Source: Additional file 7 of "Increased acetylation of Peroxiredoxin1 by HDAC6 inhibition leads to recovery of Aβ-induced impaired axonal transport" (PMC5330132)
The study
The authors treat cultured neurons and a neuronal cell line with amyloid-beta (Aβ) and test what the antioxidant enzyme Peroxiredoxin1 (Prx1), its acetylation at lysine 197, and the HDAC6 deacetylase inhibitor Tubastatin A (TBA) do in them.

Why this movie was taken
To compare mitochondria in axons across Prx1 variants and treatments. Live rat embryonic (E18) hippocampal neurons in microfluidic chambers were co-transfected with DsRed2-Mito (mitochondria, shown white on black) and one Prx1 construct. Six stacked strips, top to bottom: Prx1-WT with vehicle (Veh), Aβ, Aβ+TBA; K197Q (acetyl mimic) with Aβ; K197R (cannot be acetylated at this site) with Aβ, Aβ+TBA. Aβ was 2 µM for 24 h, then TBA 0.5 µM for 3 h. Methods give 1 s intervals for 2 min; no clock is printed, and the last frame shows labels only. Scale bars 10 µm. The direction of the cell body is not stated.

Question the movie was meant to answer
Does mitochondrial movement along axons differ between these Prx1 variants and treatments, and if so how?

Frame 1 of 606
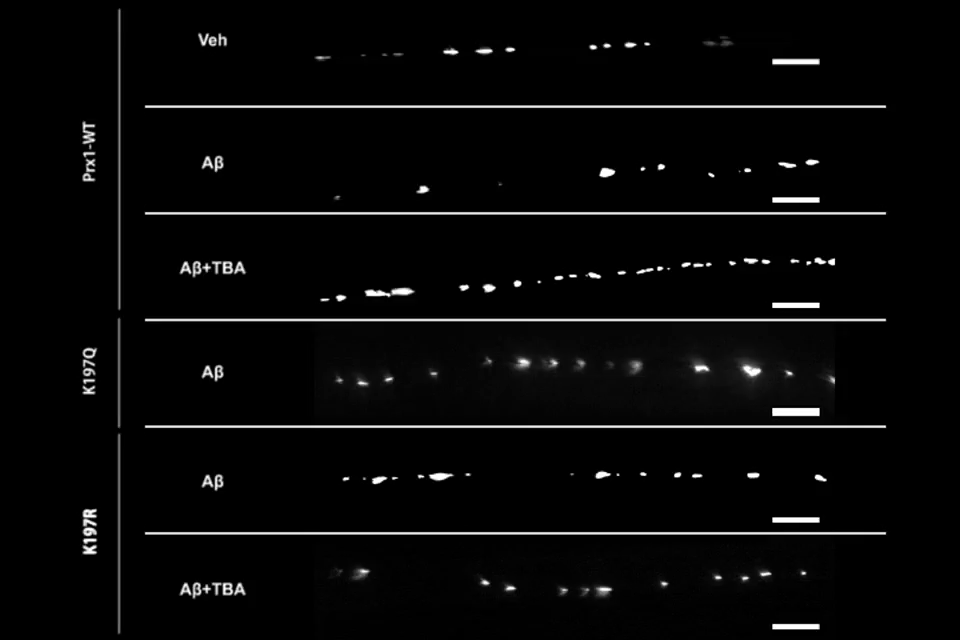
Each strip follows about 110 µm of one axon, where DsRed2-Mito labels the mitochondria but not the axon itself. In axons generally, kinesin-1, coupled through Miro and TRAK adaptors, carries mitochondria outward along microtubules and dynein carries them back, while many sit docked where ATP and calcium buffering are needed. Excess calcium or oxidants can stall this traffic, and Aβ can raise both.

Prx1 breaks down hydrogen peroxide, and other work shows that acetylation increases its activity and that HDAC6 removes the acetyl group. TBA should therefore keep Prx1 acetylated, K197Q should mimic that state, and K197R should block it. HDAC6 also deacetylates tubulin, which can affect motor traffic, so K197R with Aβ+TBA tests whether TBA needs this lysine on Prx1.

At the start, all six axons hold separate mitochondria, mostly dots or short rods up to a few micrometres long, strung in file with bare gaps. They are sparse in the Prx1-WT axon with Aβ and closely spaced with Aβ+TBA, but with one axon per condition that could be ordinary variation. The haze in the K197Q and the K197R Aβ+TBA strips makes size comparisons unsafe. A still frame cannot separate moving from docked mitochondria; displacement over the next two minutes will.

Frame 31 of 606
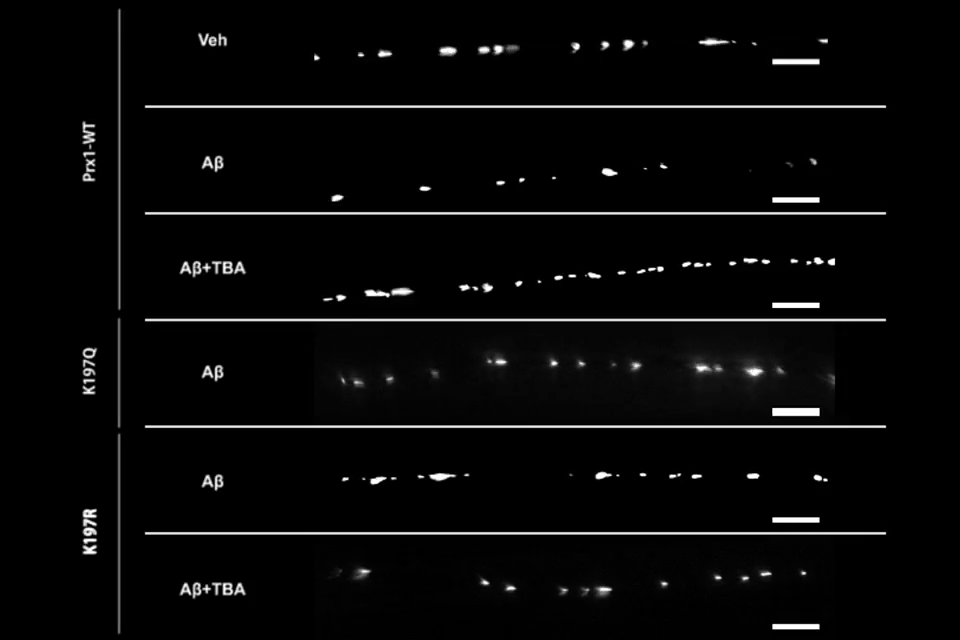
Mitochondrial transport is already running in three of the six axons. A new image appears every five movie frames, about 121 in all, as expected for 1 s steps over 2 min, so 6 s have passed. In K197Q+Aβ, one mitochondrion has moved about 5 µm to join a neighbour, while another emerges from a bright cluster and travels several micrometres the same way. In vehicle, one shifts 3-4 µm in that direction too, while a faint one slips out of an overlapping pair in the opposite direction. Speeds near 0.5-1 µm/s over successive positions fit microtubule motors, but without the cell body's position kinesin and dynein cannot be distinguished.

In Prx1-WT with Aβ+TBA, most mitochondria hold position, but a small one crosses about 5 µm to its neighbour within 3 s, and a small one then appears in the next gap along. The K197R+Aβ axon shows only slight shifts, and K197R with Aβ+TBA shows none, probably reflecting docked or stalled organelles.

In Prx1-WT with Aβ, many mitochondria brighten or vanish together late in the interval, suggesting a focus change rather than transport. The earlier impression of sparseness there was therefore partly a focus effect.

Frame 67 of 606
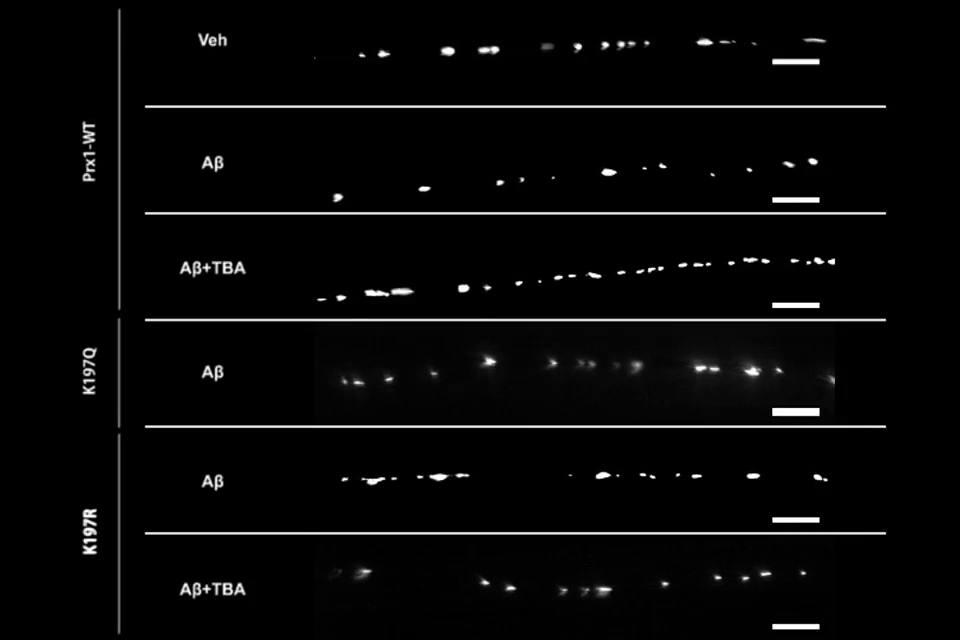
Motor-driven transport continues over the next 7 s, in both directions in several axons, but only a few mitochondria take part in each. In vehicle, the faint mitochondrion travels about 8 µm through a bare gap at roughly 1 µm/s, while an elongated one at the strip's end extends the opposite way.

K197Q+Aβ also carries traffic both ways: while its bright mitochondrion pauses against a docked neighbour, a faint one in mid-axon moves about 6 µm in the opposite direction. Blur there makes the faint one easy to miss, but it changes place steadily from second to second.

K197R+Aβ is not simply stalled: a small mitochondrion leaves a pair and covers about 5 µm toward its next neighbour, and another shifts about 3 µm the other way off a large body. Blocking acetylation at this lysine therefore does not abolish transport in this axon.

In Prx1-WT with Aβ+TBA, a small mitochondrion moves 2-3 µm between two stationary ones and ends against one; contact does not prove fusion. K197R with Aβ+TBA remains still.

In Prx1-WT with Aβ, the faded mitochondria reappear and then hold their places, supporting defocus over transport.

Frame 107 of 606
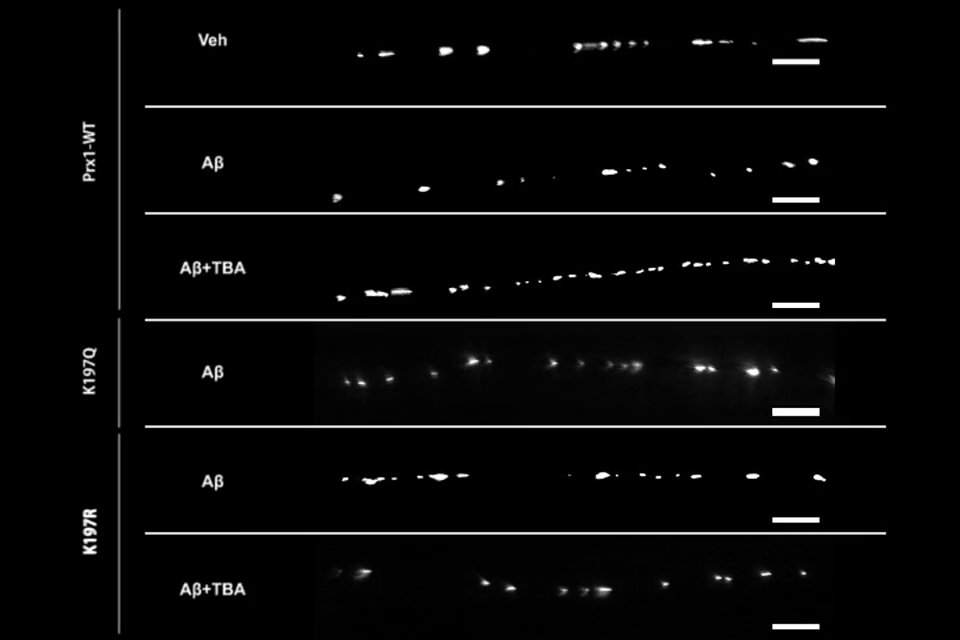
Motors now move at least one mitochondrion in every axon, including the two that had looked quiet. In K197R with Aβ+TBA, a mitochondrion travels about 4 µm in 3 s and stops close to a docked neighbour, so this axon is not immobile. In Prx1-WT with Aβ, a small one emerges beside a large docked mitochondrion late in the interval and sits about 4 µm from its centre.

The vehicle axon still has the longest run: its faint traveller crosses the rest of the gap, overlaps a docked mitochondrion for a second or two, and comes out on the far side at about its former pace of 1 µm/s. Contact with a docked organelle therefore need not end a run. In K197Q, the bright mitochondrion moves about 4 µm beyond its docked neighbour, while the faint one continues about 7 µm the opposite way.

With Prx1-WT and Aβ+TBA, the docked body that the small mitochondrion had joined stretches, and a small one emerges on its other side. The small organelle having passed is the simplest reading, though fission cannot be excluded because a matrix label does not show the outer membrane dividing. Elsewhere another starts a quick 4-5 µm move. K197R+Aβ shifts only about 1 µm. Most mitochondria stay docked.

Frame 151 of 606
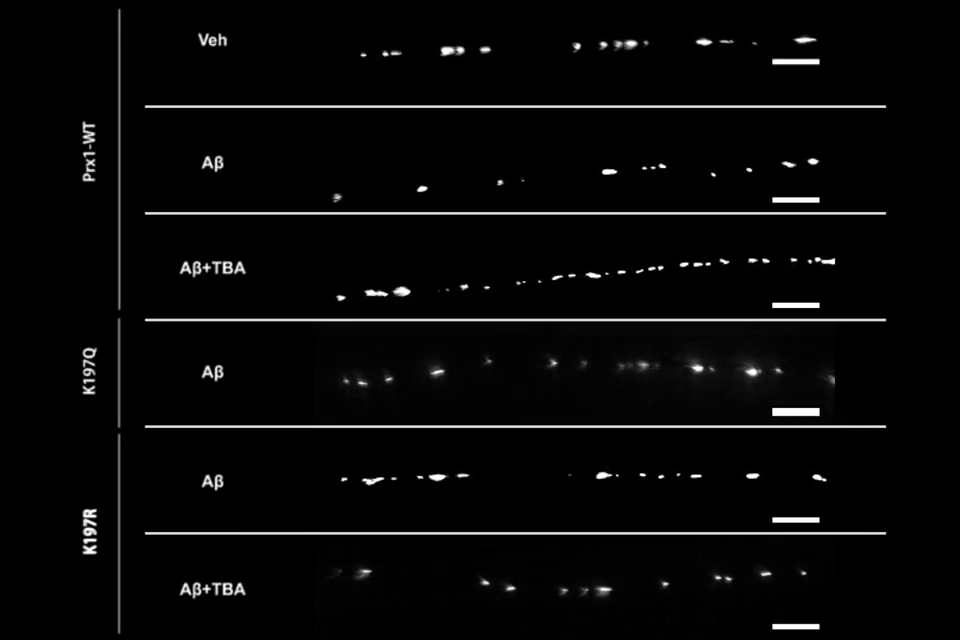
Sustained motor-driven transport is clear in the K197Q+Aβ axon: the bright mitochondrion travels on for another 7 µm to a docked neighbour at about 0.8 µm/s, steady enough to suggest a motor staying engaged rather than diffusion, while the faint one coming the other way passes through the blurred mid-axon cluster. The merged signal where the bright one stops does not establish fusion.

In vehicle, a mitochondrion separates from a docked one and moves about 5 µm to the next, while the earlier traveller advances about 8 µm the opposite way through a row of docked organelles, each brightening in turn as it overlaps them. This strengthens the case for bidirectional traffic.

In Prx1-WT with Aβ, the small mitochondrion beside the large docked one moves about 5 µm, passes one member of a pair and sits between the two, so Aβ has not stopped all movement. With Aβ+TBA, a small mitochondrion crosses about 5 µm in 4 s between docked bodies, while elsewhere an elongated one becomes compact and a faint point appears beside a small one, which could be fission, separation or blending of successive images.

Both K197R axons stay almost entirely docked, but this short lull cannot establish a variant effect.

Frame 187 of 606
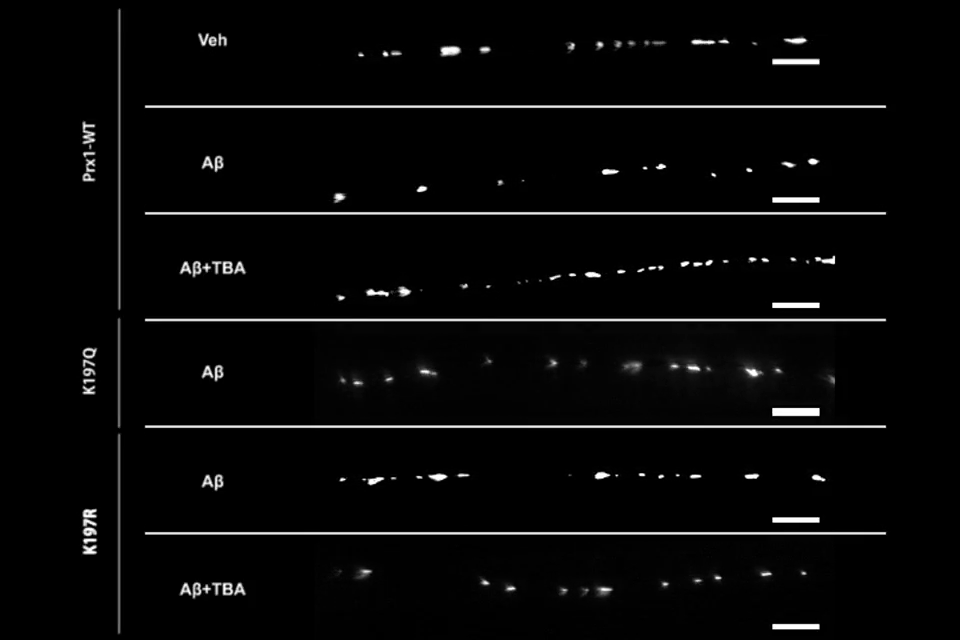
Motors restart a mitochondrion in the K197R Aβ+TBA axon, one of the quietest so far. The one that had stopped beside a docked neighbour meets it, overlaps for about 2 s, and is then about 4 µm beyond and still moving at over 1 µm/s, while the neighbour's place stays filled. The traveller most likely passed a docked organelle. TBA does not need lysine 197 for some movement to occur here, but rescue is unproven.

The vehicle traveller clears the docked row and covers about 7 µm toward the next large body. In Prx1-WT with Aβ+TBA, the small mitochondrion travels about 5 µm toward a large docked body as a single point, which weakens a fission reading of the doubled signal; blending of successive images could have produced it.

In K197Q, the bright mitochondrion pauses about 4 s at its docked neighbour, then moves off about 3 µm. Farther along, the faint one crosses the gap beyond the blurred cluster and merges visually with a large body just as another leaves that body in the opposite direction by about 4 µm; crossing and reversal both fit. Prx1-WT with Aβ shows only a 2 µm approach within its trio, and K197R+Aβ remains docked.

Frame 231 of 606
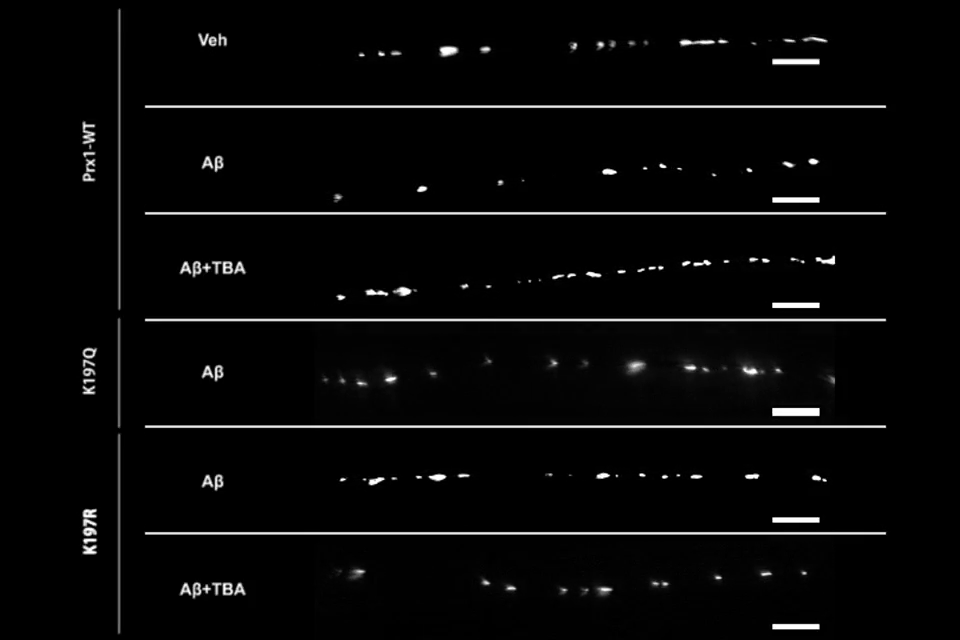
Motor-driven transport now reaches the K197R+Aβ axon, so its earlier quiet was a lull. One mitochondrion emerges beside a large docked one and covers about 10 µm at roughly 1.3 µm/s. It passes a faint mitochondrion that keeps its place, so docked organelles do not block the track.

In K197R with Aβ+TBA, the moving mitochondrion continues without slowing, overlaps the next docked one for a second or two, and stops about 2 µm beyond it, completing about 14 µm since it set off. The docked one stays where it was, so passing fits better than displacement.

The K197Q axon sends its bright mitochondrion about 7 µm to another docked neighbour, past one that keeps its place, while a second travels about 8 µm the same way into the blurred cluster. A faint one emerges beyond the large body and moves about 4 µm the opposite way.

The vehicle traveller covers another 7 µm and reaches a large body just as a mitochondrion leaves it the other way. In Prx1-WT with Aβ, the small one passes the next of its docked neighbours and moves 3-4 µm beyond. With Aβ+TBA, the earlier traveller settles against the large body and most others stay docked.

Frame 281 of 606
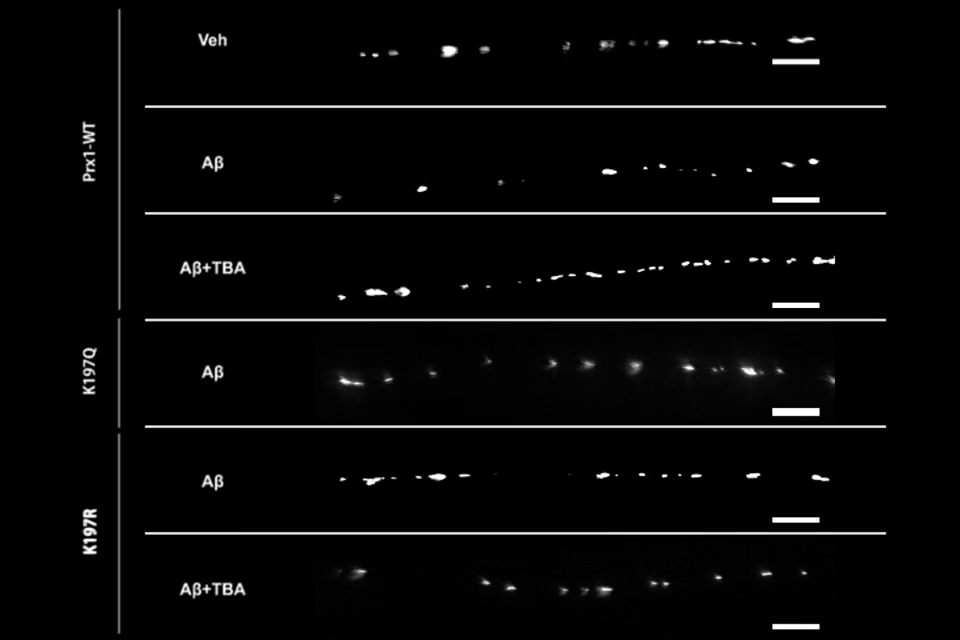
Two of the axons send mitochondria on long single runs past docked neighbours, with one more in vehicle. In K197R+Aβ, the mitochondrion that had passed its docked neighbour goes on about 11 µm into the bare gap at a steady pace near 1.2 µm/s, dimming probably as it leaves focus. With its earlier stretch that makes just over 20 µm in one direction, so an unacetylatable lysine 197 does not prevent long processive transport here.

In K197Q+Aβ, the bright mitochondrion resumes after a brief pause and covers about 9 µm, passing docked neighbours that stay in place. A second body leaves the blurred cluster and moves about 9 µm within 6 s toward the next docked one. A faint one enters from the strip's end and comes about 6 µm the opposite way, so traffic there runs in both directions.

The vehicle traveller emerges from the large body and goes on, while a bright mitochondrion spreads about 5 µm the other way and a faint one crosses about 6 µm in that direction too.

In Prx1-WT with Aβ, the small mitochondrion creeps on about 3 µm, below 0.5 µm/s, and meets a second small one heading the opposite way. With Aβ+TBA, the earlier traveller merges visually with the large body. K197R with Aβ+TBA has paused.

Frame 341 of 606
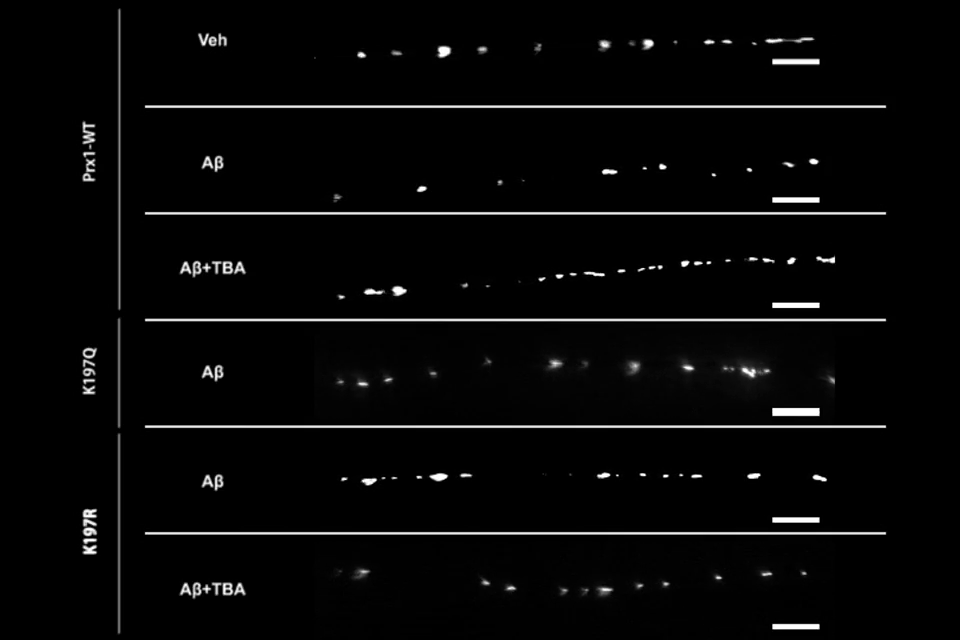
Motor traffic is led by the vehicle and K197Q+Aβ axons. The vehicle traveller covers another 10-11 µm and reaches the bodies at the strip's end, where a mitochondrion is coming the other way; the stretched signal of about 10 µm there is probably these organelles overlapping rather than elongation. Since leaving its pair it has gone more than 55 µm at about 0.9 µm/s, the longest run yet. Another vehicle mitochondrion moves about 6 µm across a gap, more slowly at 0.5 µm/s.

In K197Q, the bright mitochondrion passes the last docked ones and runs about 7 µm out of view. In mid-axon another pauses at a docked neighbour, then moves about 6 µm the same way to the next, the neighbour keeping its place.

In K197R+Aβ, the faint traveller overlaps the next docked mitochondrion, reappears beyond it and merges with the large body after that, ending a run of about 32 µm. With TBA, the traveller moves on about 3 µm.

Prx1-WT with Aβ is slow but not still: the two small mitochondria that met part, one reaching the docked neighbour ahead and the other going about 5 µm the opposite way to a different one. With Aβ+TBA, a mitochondrion leaves the end group and moves about 6 µm.

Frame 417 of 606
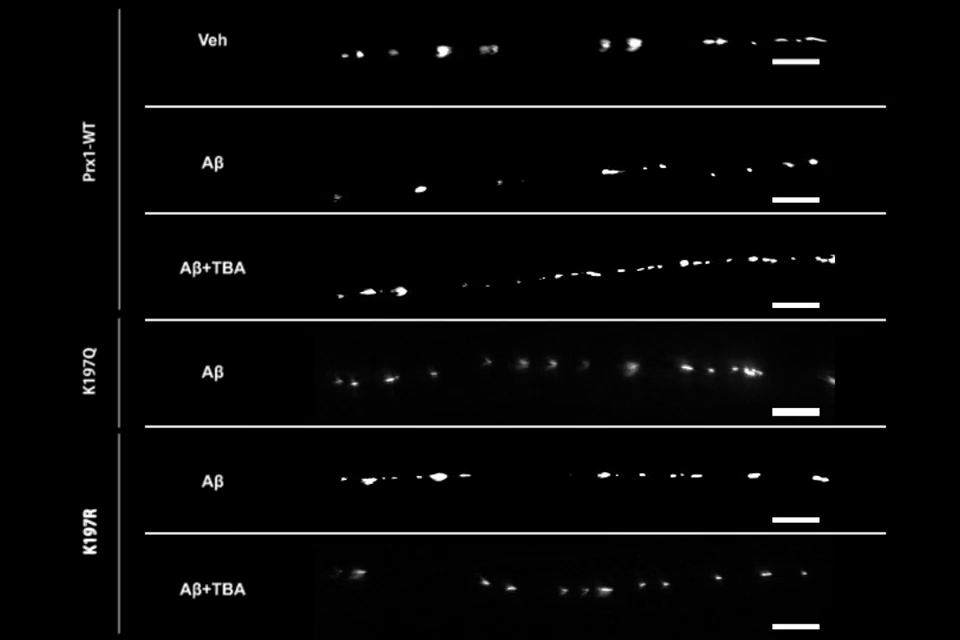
Motors carry mitochondria both ways in the vehicle and K197Q+Aβ axons. In vehicle, one covers about 9 µm toward a docked neighbour at 0.6 µm/s, another leaves the strip's end and goes about 10 µm the same way at close to 1 µm/s, and a third moves about 6 µm in the opposite direction. With that departure the long signal at the strip's end resolves into separate bodies, favouring organelles lined up in file over elongation.

In K197Q, a mitochondrion leaves its docked neighbour and travels about 6 µm with a short pause, and another covers about 12 µm the same way at 0.8 µm/s, straight past the brightest body. A third crosses about 6 µm the other way and joins a docked mitochondrion, so acetyl-mimic Prx1 accompanies traffic both ways here.

In Prx1-WT with Aβ most mitochondria stay docked, yet a faint one leaves the pair, passes one member and covers about 8 µm in 6 s, so at least one motor can still run at normal speed in Aβ. With Aβ+TBA, the mitochondrion from the end group moves about 4 µm more and stops. K197R+Aβ shifts one by about 1 µm, and K197R with Aβ+TBA stays docked.

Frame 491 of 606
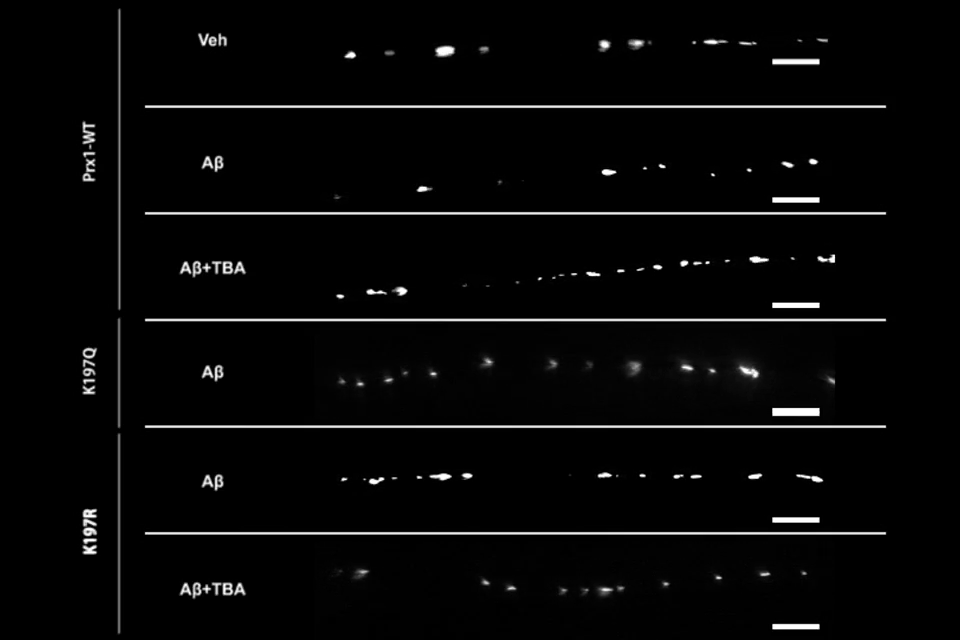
Motors keep both the vehicle and K197Q+Aβ axons busy, while the other four mostly rearrange locally. In K197Q, a mitochondrion crosses about 8 µm in roughly 10 s to overlap its neighbour. Another leaves a docked body the opposite way and covers about 9 µm to the next one. A second small body then starts along that same path, so this axon still supports two-way traffic.

In vehicle, one mitochondrion passes slowly over a docked one that keeps its place, then crosses to the next, about 9 µm in all at roughly 0.6 µm/s. Near the strip's end, another runs about 10 µm the same way at close to 1 µm/s.

In K197R with Aβ+TBA, the traveller that had rested since its last hop sets off again and covers 4-5 µm in the same direction toward a docked body, still moving as the interval ends. In K197R+Aβ, a mitochondrion begins to pull out of the end body by about 3 µm. With Prx1-WT, mitochondria under Aβ+TBA overlap and separate over 2-3 µm, and under Aβ alone the faint one joins the large docked body and the rest stay docked. This fits Aβ reducing traffic and the acetyl mimic preserving it, but single axons cannot establish that.

